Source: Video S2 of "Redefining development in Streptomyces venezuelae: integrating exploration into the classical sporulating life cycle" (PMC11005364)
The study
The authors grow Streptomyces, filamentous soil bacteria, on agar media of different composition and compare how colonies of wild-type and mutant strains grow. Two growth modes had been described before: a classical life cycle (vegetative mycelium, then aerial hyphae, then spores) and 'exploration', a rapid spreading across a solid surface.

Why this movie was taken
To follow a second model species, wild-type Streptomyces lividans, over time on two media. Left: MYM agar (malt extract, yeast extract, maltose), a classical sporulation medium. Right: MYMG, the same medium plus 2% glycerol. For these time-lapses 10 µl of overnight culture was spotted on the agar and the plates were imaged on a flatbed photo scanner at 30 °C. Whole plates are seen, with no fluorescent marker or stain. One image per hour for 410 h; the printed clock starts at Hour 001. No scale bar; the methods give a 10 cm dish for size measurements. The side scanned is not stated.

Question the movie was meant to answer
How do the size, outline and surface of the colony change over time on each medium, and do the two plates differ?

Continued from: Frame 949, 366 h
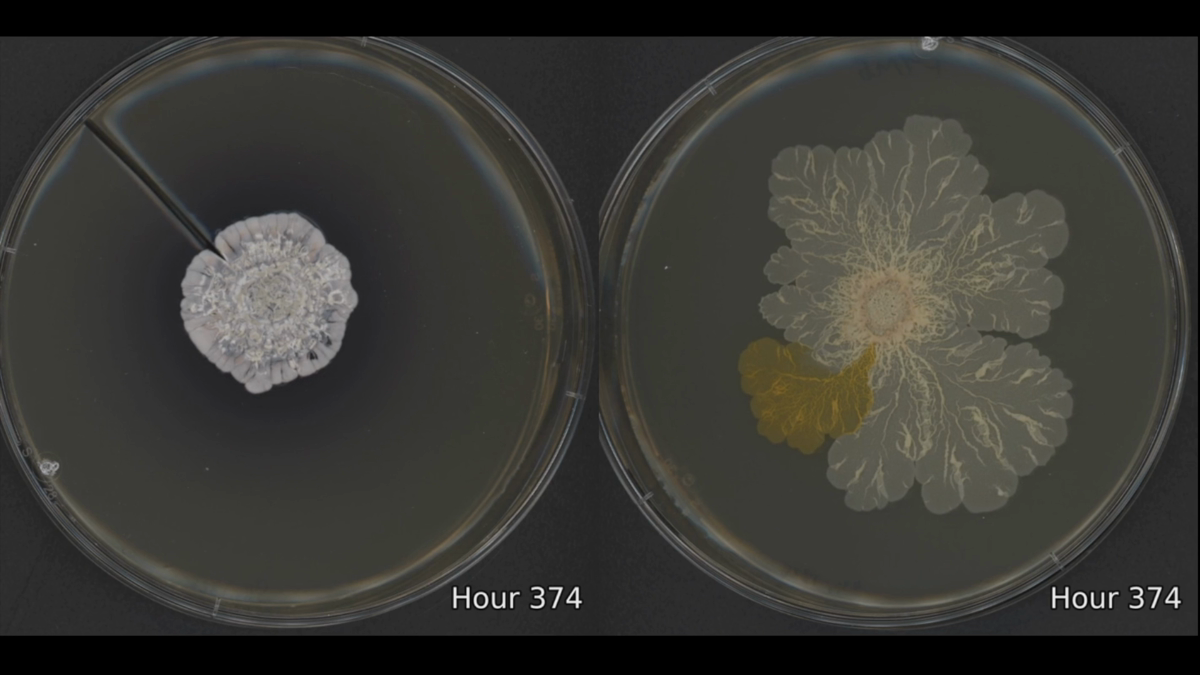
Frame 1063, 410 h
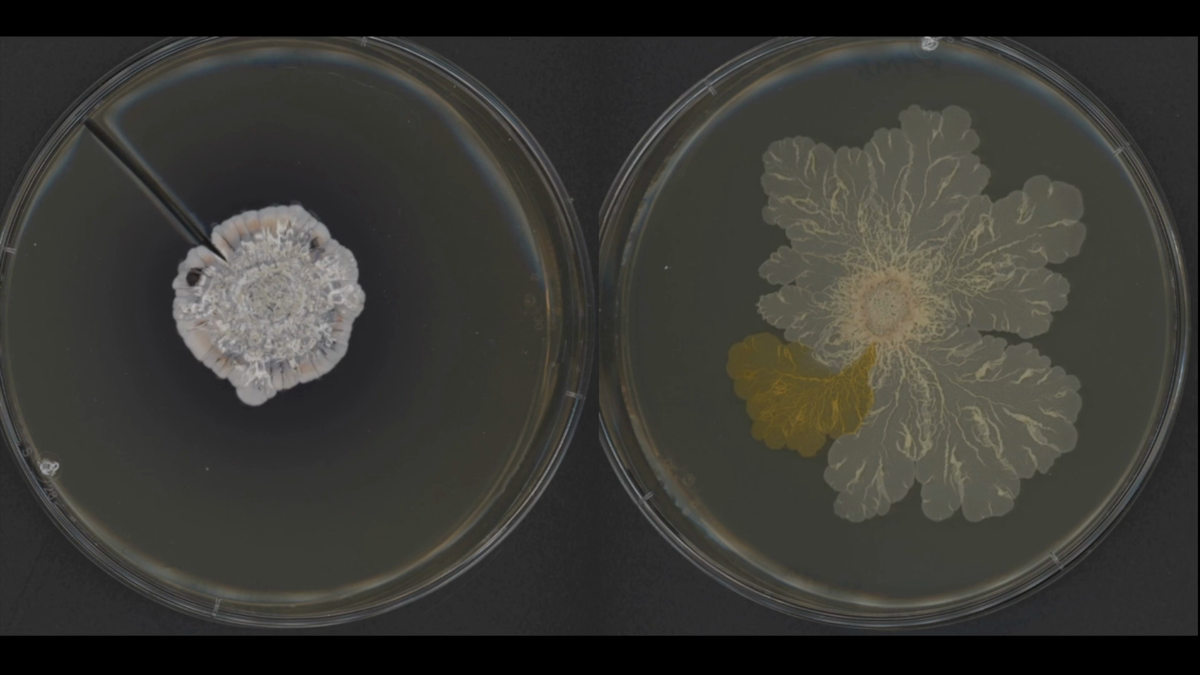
On glycerol, *S. lividans* is still spreading at its margin, but has slowed to about the pace of the MYM colony. Over roughly 46 h (the printed clock holds at Hour 410 while both margins keep moving; 10 cm dish assumed), the glycerol margin averaged about 28 µm per hour, with about 70-80 in the leading lobe, 26 in the amber sector and about 10-15 in the crowded small lobes. Nutrient depletion, drying or accumulated inhibitors could slow the front. The glycerol colony still shows no white aerial layer.

On MYM, the margin also averaged about 28 µm per hour, hardly changed since the first days, and one bulging lobe advanced about 45. Slowing on glycerol alone points to something that the larger colony, or its medium, exhausts or produces. Dark spots come and go: those in the outer zone at Hour 374 faded, two appeared by Hour 410 near the margin, and one then shrank while the other grew rounder. This favours exuded, perhaps pigmented droplets over collapsed aerial patches. A beige tint in the outer zone suggests continuing maturation or pigment.

Overall, glycerol accompanied a much larger, lobed, ridged colony, consistent with exploration, and MYM a compact one with probable aerial growth.

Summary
*Streptomyces lividans* grows as branching filaments that extend at their tips, so each colony widens at its margin and matures behind it. Both plates began at Hour 001 as similar faint drop-sized discs. On MYM, a white rim, probably aerial hyphae, was thick by Hour 049 and later covered most of the colony. A dark halo, probably secreted pigment, deepened in the agar, and a crack in the agar held back the margin where they met. The colony widened at an almost constant 25-35 µm per hour and stayed compact, reaching about 3 cm at 410 h (10 cm dish assumed).

With glycerol, a pitted centre formed and lobes pushed out without whitening. The two colonies widened equally until about Hour 100; the glycerol colony then sped up, with thin mycelium leading and branching ridges appearing behind it from about Hour 133. Its average margin speed levelled off near 117 µm per hour between about Hours 217 and 266, above the 90 reported for exploring *S. venezuelae* (PMC5207766), then fell to the MYM pace by the end, perhaps through depletion or drying. This colony reached about 6-7 cm. Glycerol probably favours surface spreading over aerial development, but the mechanism is not visible.

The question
The movie answers clearly that these two plates differ. At Hour 049 the colonies were similar in width, but only MYM had a bright white rim. By Hour 217 the glycerol colony was larger, deeply lobed and ridged, while MYM stayed near-round and white. At Hour 326 the glycerol colony was about twice as wide, and at 410 h still so, although MYM had become more scalloped and tinted beige.

It only partly answers whether this is a developmental switch. The spreading is consistent with exploration, which *S. lividans* did not show beside yeast in earlier work (PMC5207766). But hyphae and spores are unresolved, wetting or osmotic effects are not separated, and there is one plate per medium. In the companion movie, *S. venezuelae* on the same glycerol medium spread at up to about 280 µm per hour before Hour 073 and then whitened by Hour 085, so glycerol medium does not by itself prevent a white layer.

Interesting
1. An amber sector on glycerol, visible by about Hour 145, kept sharp borders through 410 h and advanced at about the colony's average speed. A heritable variant is likely (moderate-high confidence); a local pigment switch is possible. Its pace argues weakly against the costly large chromosome-end deletions known in *S. coelicolor* (PMC9046218). Restreak sector and neighbouring mycelium on both media, then sequence their genomes, including the chromosome ends.

2. The dark halo appears only around MYM. Glycerol may repress a diffusible pigment such as actinorhodin, or change pH and hence its colour. I am fairly confident of the difference, but not of the compound, since wild-type *S. lividans* made no actinorhodin in another study (PMC8981147). Extract agar for mass spectrometry, test pH shifts and compare an actinorhodin-deficient mutant.

3. Ridges stay in place while new ones form farther out, and clefts between lobes persist to the end. Ridges may be buckled or thickened mycelium, and clefts may be inhibited or depleted zones; both explanations are low confidence. Section ridges, track surface beads while varying agar stiffness, and place fresh inoculum or nutrients in the clefts.

